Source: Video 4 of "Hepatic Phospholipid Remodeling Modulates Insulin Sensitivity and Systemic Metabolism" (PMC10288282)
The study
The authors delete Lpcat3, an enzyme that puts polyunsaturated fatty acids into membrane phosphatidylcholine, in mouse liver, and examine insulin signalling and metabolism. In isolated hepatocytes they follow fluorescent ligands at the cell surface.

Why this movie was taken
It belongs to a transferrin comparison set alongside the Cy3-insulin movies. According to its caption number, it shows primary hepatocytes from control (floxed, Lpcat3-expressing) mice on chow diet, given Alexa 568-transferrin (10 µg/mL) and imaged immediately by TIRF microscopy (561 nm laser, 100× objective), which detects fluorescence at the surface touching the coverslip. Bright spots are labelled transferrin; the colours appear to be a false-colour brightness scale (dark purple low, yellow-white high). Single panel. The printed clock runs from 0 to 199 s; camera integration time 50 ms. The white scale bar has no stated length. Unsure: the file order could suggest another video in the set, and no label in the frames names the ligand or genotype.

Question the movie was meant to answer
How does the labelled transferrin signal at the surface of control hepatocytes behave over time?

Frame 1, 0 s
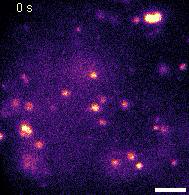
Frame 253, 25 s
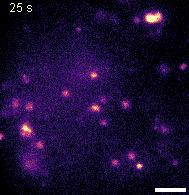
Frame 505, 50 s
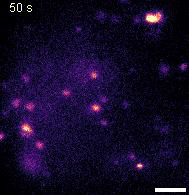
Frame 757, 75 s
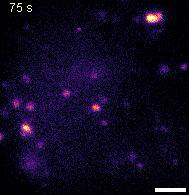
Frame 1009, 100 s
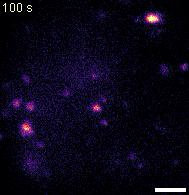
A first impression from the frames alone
Sites beyond the haze behave like those within it: an unused internal control for uptake versus bleaching. Seen: the haze forms a dome over one part of the field, with several sites beyond its visible edge. Both groups stay in place, drop abruptly (31, 36-37, 70, 143, 144 and about 180-184 s outside or near the margin; 70, 92-96, 131 and 134 s inside), and many leave weak residues. Inference: if the haze marks the cell footprint, the outer sites are on bare glass or under a thin margin, and matching kinetics would argue that the drops need no endocytosis. The haze edge may not be the cell edge, so this is suggestive only.

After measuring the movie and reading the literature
Spots in and beyond haze: no usable control
Glowing transferrin spots stay put and drop suddenly both inside and outside the hazy part of one liver-cell movie (21 drops), but no picture shows where the cell ends, and the numbers are too small to show that the two groups behave the same.

The movie shows Alexa 568-transferrin at the underside of a control hepatocyte. The first reader suggested that spots beyond the central haze might sit on bare glass. If they vanish like the spots inside, vanishing need not mean uptake.

The decisive tests cannot be run: no movie shows a cell outline, and no cell-free coverslip was filmed. Cause and location are therefore untested.

What is seen. Twenty-one sites in this movie drop abruptly. Residues stay in place in 17 of 21, and 17 tracked sites share one slow drift inside and outside. The fraction lost is 0.52 in the dome (7 sites) and 0.53 elsewhere (14); the residue is 0.12 and 0.10. The quoted drop times are reproduced.

What is not seen. The haze has no sharp edge, and the lower-right group called 'outside' starts in its own haze lobe. Hold times are not shown to match: the dome loss rate is about 0.45 of that beyond, limits 0.15-1.2. The p value runs from 0.006 to 0.68 with the cut-off, and the tendency rests on seven corner sites. A two-fold difference would be caught only 26% of the time. 'Alike' means 'not distinguishable'.

Other movies. Abrupt drops appear in 4 of 4 others measured, 5 to 19 per movie, with no significant tie to haze.

Explanation. I favour fixed clusters with a few dominant dyes losing signal under light (about 45%). Simulated bleaching of two to five dyes gives similar drops; twenty or fifty dyes almost never do. Against it, 14 of 21 drops remove at least half the signal, sizes vary five-fold and spots are wide. Vesicle departure (about 25%) and ligand release (about 15%) are not excluded. No bright spots arrive, but dim arrivals would be missed.

Paper and literature. Fig S4D shows stills of this movie only, without quantification, outline or glass control; the text says transferrin uptake was unaffected, and no passage on bleaching was found. The nearest work, PMC3458086, shows labelled proteins sticking to coated glass, collagen protecting least among protein coatings in the cell-free test; PMC3774629 extends this to dyes. What is left as new is only the case: this published movie lacks the control that would separate uptake from bleaching. That is a fair request, not a finding, and I score it low.

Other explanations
1. Endocytosis or departure of a vesicle from the lit layer (about 25%). For: 14 of 21 drops remove at least half the signal, mostly within a few samples. Against: a residue in place in most sites, no sideways movement. Not excluded.
2. Unbinding or release of ligand, including vesicle fusion (about 15%). Fusion could give a flash; none noticed, but 0.4 s sampling could miss it. Not excluded.
3. Uneven illumination setting drop times (share of the remaining 15%). A first test gave rho 0.65, p 0.0015 between local haze loss and drop time; wider spot masking gave 0.42, p 0.07, and early haze loss 0.38, p 0.11. Unproven.
4. A global focus or lamp event. Drop pairs within 0.45 s exceeded chance (5 vs 1.0, p 0.006), but pairs within 0.85 s were 5 vs 2.0, p 0.054 or 3 vs 1.6, p 0.21. Most sites did not change then, so unlikely.
Separate question, location: about 50% that all sites lie under cells, the haze being only the thickest or closest zone. For: no sharp edge, second haze lobe. If camera pixels are 16 um (assumed), the field is about 30 um, one hepatocyte wide.

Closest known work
Nearest: PMC3458086 (opened at passages). Labelled proteins stick to coated, cell-free glass and give immobile spots in cell tracking; collagen was the least effective protein coating in the cell-free test, though it did reduce binding of one dye under cells. Same: collagen coating and the very control the finder asks for. Differs: EGF, affibodies, lysozyme; not transferrin or hepatocytes.
PMC3774629 (opened at passages): dye choice sets how many immobile, substrate-bound spots appear; bleaching times per dye. Differs: studies mobility, not drops.
PMC4571095 (opened at passages): TIRF of transferrin-receptor vesicle exocytosis in HeLa; bears on rival 2.
PMC5589927 (opened at passages): ligand internalisation by TIRF.
PMC10288282: source paper, opened.
Left as new: only that this published movie has fixed, abruptly dropping spots in and beyond the haze and no control that separates uptake from bleaching.

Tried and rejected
- Outer sites drop earlier: depends on the cut-off and one corner cluster.
- Drop time follows local haze loss: not significant after wider masking.
- Synchronous drops: excess in the shortest window only.
- Relative motion of cell and glass: none found; shared drift does not locate the sites.
- Large multi-dye deposits bleaching smoothly, my first wording: contradicted by simulation (2 of 60 at 20 dyes, 0 of 60 at 50).
- Many LKO transferrin sites ramp upward, also my first wording: narrowed to 4 of 37 bright sites rising >15%, vs 1 of 33 here.
- Arrivals: 0 in this movie; the detector found 0 of 3 synthetic spots at amplitude 10, 1 of 3 at 15, 2 of 3 at 20, 3 of 3 at 40. Dim arrivals would be missed.
- The drop rule gave 2 upward flags in 45 sites of LKO transferrin, so its 5 drops there are less secure.

